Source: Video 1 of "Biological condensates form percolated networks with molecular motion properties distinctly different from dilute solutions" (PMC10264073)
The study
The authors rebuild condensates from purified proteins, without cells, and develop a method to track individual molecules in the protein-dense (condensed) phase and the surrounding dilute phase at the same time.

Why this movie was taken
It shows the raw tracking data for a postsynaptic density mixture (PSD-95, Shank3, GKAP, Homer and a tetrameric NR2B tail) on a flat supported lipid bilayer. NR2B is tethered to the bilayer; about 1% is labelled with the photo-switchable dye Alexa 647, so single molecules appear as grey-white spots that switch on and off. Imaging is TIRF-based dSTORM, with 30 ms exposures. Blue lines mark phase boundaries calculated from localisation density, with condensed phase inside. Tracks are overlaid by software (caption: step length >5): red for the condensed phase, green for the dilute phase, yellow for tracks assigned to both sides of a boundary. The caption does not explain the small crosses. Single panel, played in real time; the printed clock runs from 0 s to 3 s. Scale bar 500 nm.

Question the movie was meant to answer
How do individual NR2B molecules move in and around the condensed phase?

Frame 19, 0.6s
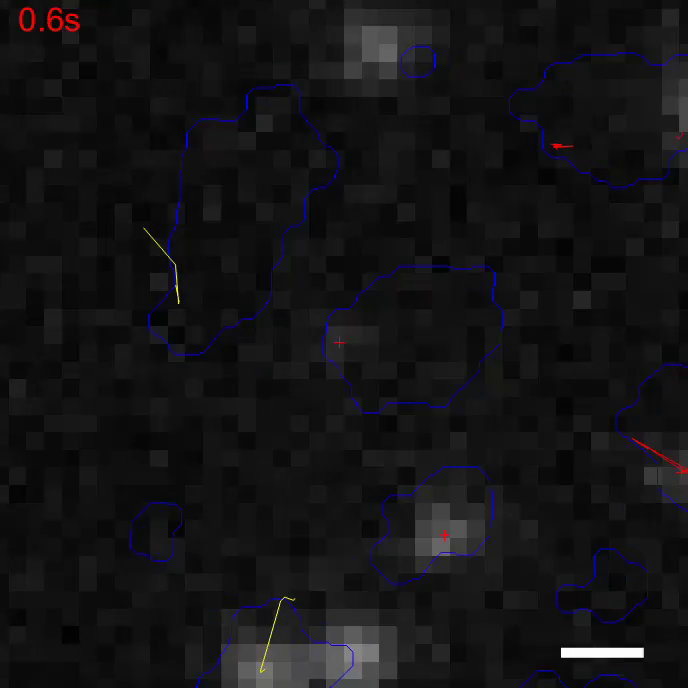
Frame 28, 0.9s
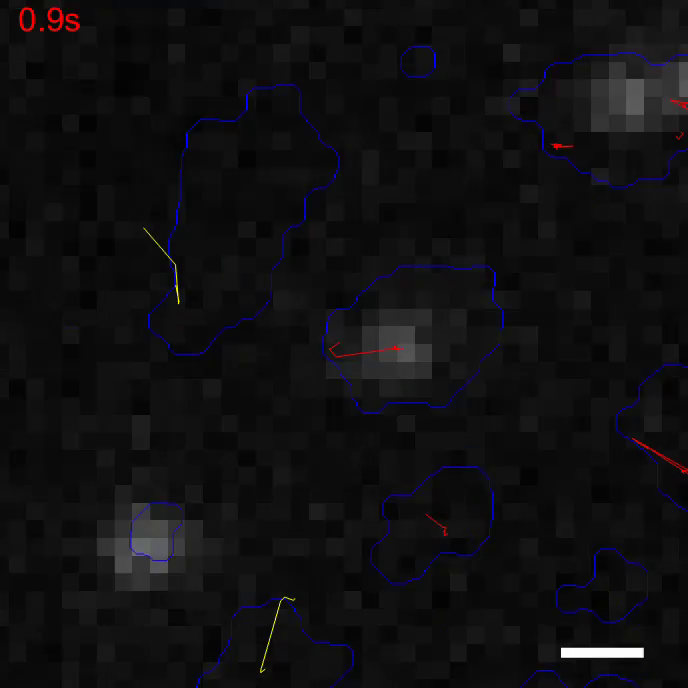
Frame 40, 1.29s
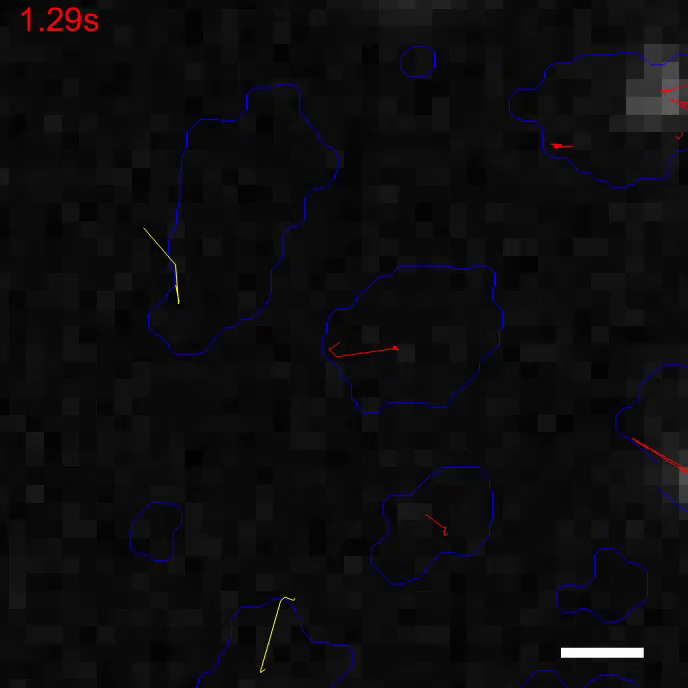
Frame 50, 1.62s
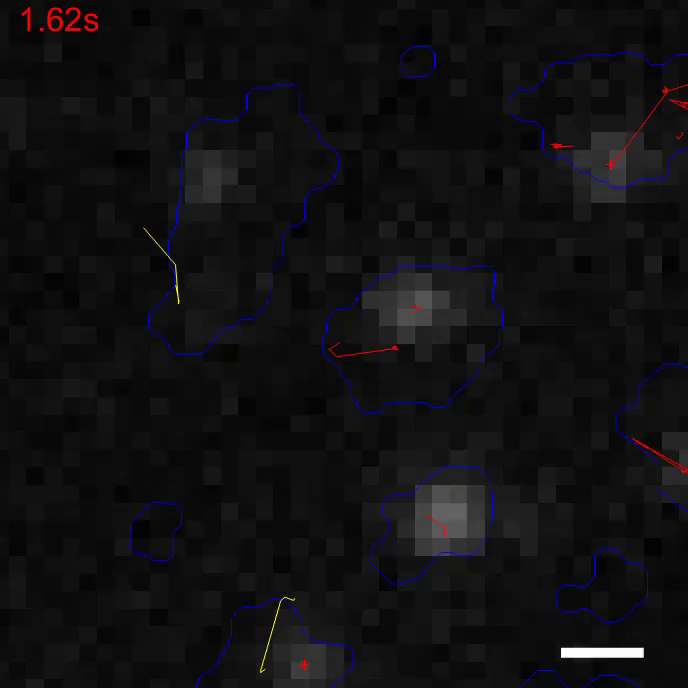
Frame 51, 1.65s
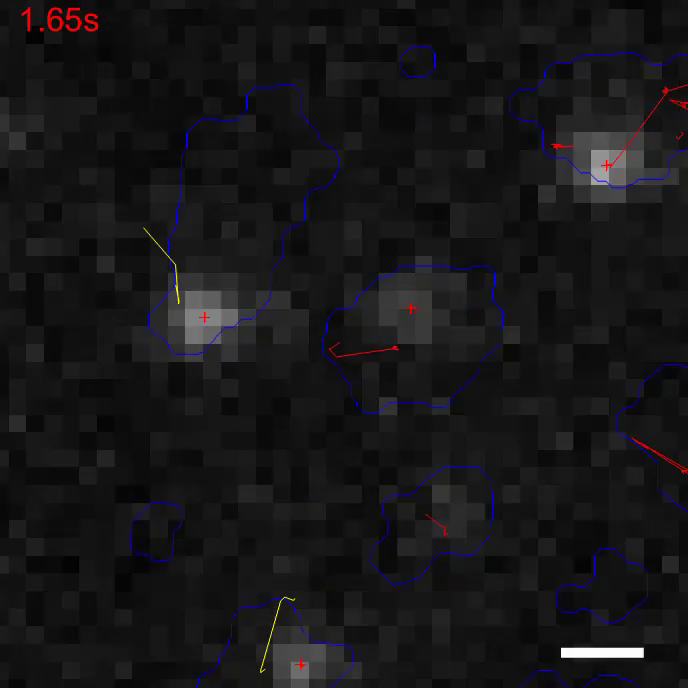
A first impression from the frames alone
NR2B emitters are immobile outside every computed condensate. Seen: one emitter beside the smallest patch stays in place from about 0.3 to 0.72 s and its site relights at 2.34 s. Another, far from any outline, stays within tens of nanometres from about 1.89 to 2.31 s. Known: a freely tethered tail on a fluid bilayer should cover hundreds of nanometres in that time, as the exiting tail does. Inference: nanoclusters below the outline threshold (pre-percolation oligomers of NR2B with scaffold), pinning at bilayer defects, or dye stuck to the glass. If they are nanoclusters, the dilute phase is not a simple dilute phase.

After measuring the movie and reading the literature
"Free" stuck molecules sit on un-outlined edge condensates
Two receptor-tail molecules that seem frozen on bare membrane lie at the border of the camera image, where an ordinary fluorescence picture in the paper shows condensate patches that the software did not outline or outlined only in part.

A freely tethered NR2B tail on a fluid bilayer should wander hundreds of nanometres in 0.4 s. Two emitters that appear to be on bare dilute membrane do not, and I confirm this for 2 of 2. One stays within 12 x 10 nm for 14 frames, the other within 14 x 15 nm for 13, with flat MSD close to fit precision; none of 20,000 simulated walkers at the paper's NR2B-alone diffusion coefficient was as compact. The same fitting follows the exiting tail with a median step of 112 nm, and crosses match spots to about 9 nm.

What is not supported is that these places are dilute phase. First, the limits: I could not recompute outlines from the authors' localisations, and there is no control movie with NR2B alone or two colours. The following rests on the movie and published figures.

Fig 2B shows this field is the top-left corner of the camera image. The published localisation map and TIRF overlay begin only at about movie x=75, y=46. The upper-left emitter, x=39, lies outside that area; the other, y=50, is at its limit. Among fits of 8 or more frames, 0 of 3 in the border band carry software crosses, against 12 of 13 elsewhere; numbers are small and the band was chosen afterwards.

The strongest evidence is the uncropped TIRF panel of Fig 1B. It shows patches at the left and top borders that the outline maps omit or clip. Registered by shared condensates, both named emitters fall on these patches (2 of 2), and the "smallest round condensate" is probably the clipped part of one. The movie's summed signal agrees. The simplest reading is NR2B in the confined state the paper describes inside condensates.

Evidence against: of 7 linked border spots outside outlines, 5 map onto a TIRF patch but 2 short left-edge ones do not. The localisation map has dots within about 70 nm of the top emitter, so detection there is not wholly absent. Registration was by eye, about one camera pixel. TIRF cannot exclude a nanocluster beside a patch. Border rejection by the software is inferred; the Methods do not mention it.

The broader idea is already in the paper: the authors infer pre-percolated NR2B/PSD complexes in the dilute phase from displacements. These two spots add no clear evidence for it. What remains is a caution for this one movie: do not read bare membrane from missing outlines within about four camera pixels of its top and left borders.

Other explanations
Sub-threshold NR2B-scaffold nanoclusters (about 6%). For: immobility; the paper infers pre-percolated dilute states; the 2 of 7 border spots with no TIRF patch. Against: 2 of 2 named sites overlap resolvable TIRF patches, and 0 fits of 8 or more frames well inside the field are immobile clearly outside an outline.

Bilayer defects (about 3%). For: noise-limited immobility. Against: the paper reports no confined state for NR2B alone; overlap with TIRF patches.

Dye or protein stuck to glass (about 4%). For: noise-limited immobility, relighting within 35 nm. Against: overlap with TIRF patches; confined NR2B in condensates looks the same, e.g. frames 23-30 in the round patch, rms 14 nm. No movie without NR2B exists to exclude it.

Overlay misregistration (about 2%). Against: median spot-cross offset -1.5, 0.0 px, about 9 nm (SD 4.8 and 2.4 px, 122 pairs), far below 142 nm.

Repeated frames: none found.

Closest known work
PMC10264073 (source, opened; the only paper I opened). Same: confined NR2B in condensates, NR2B-alone control, inferred pre-percolated dilute species. Left as new: only the caution that outlines and tracks are missing near this movie's top and left borders.

Read as abstract openings only: PMC11116469 (pre-percolation clusters of FET proteins in sub-saturated solution); PMC10427612 (NELF clusters before condensation in cells); PMC9181613 (EGFR-Grb2 condensates on a membrane). They share the cluster idea or the platform, but differ in system and do not bear on this edge effect.

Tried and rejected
- Overlay misregistration: rejected.
- Slow diffusion: rejected for D of 0.005 um2/s and above; at 0.002 um2/s still unlikely (0.1% for A, 1.3% for B).
- Duplicate frames: none.
- First outline mask failed to fill regions and was discarded. The repaired mask still leaves broken outlines unfilled, so its distances are used only for A and B.
- Absence of tracks in Fig 2C as proof: rejected, since that panel shows representative tracks.
- Missing crosses as sole proof: weak; one 8-frame interior-side emitter (355,656) and several short interior ones also lack them.

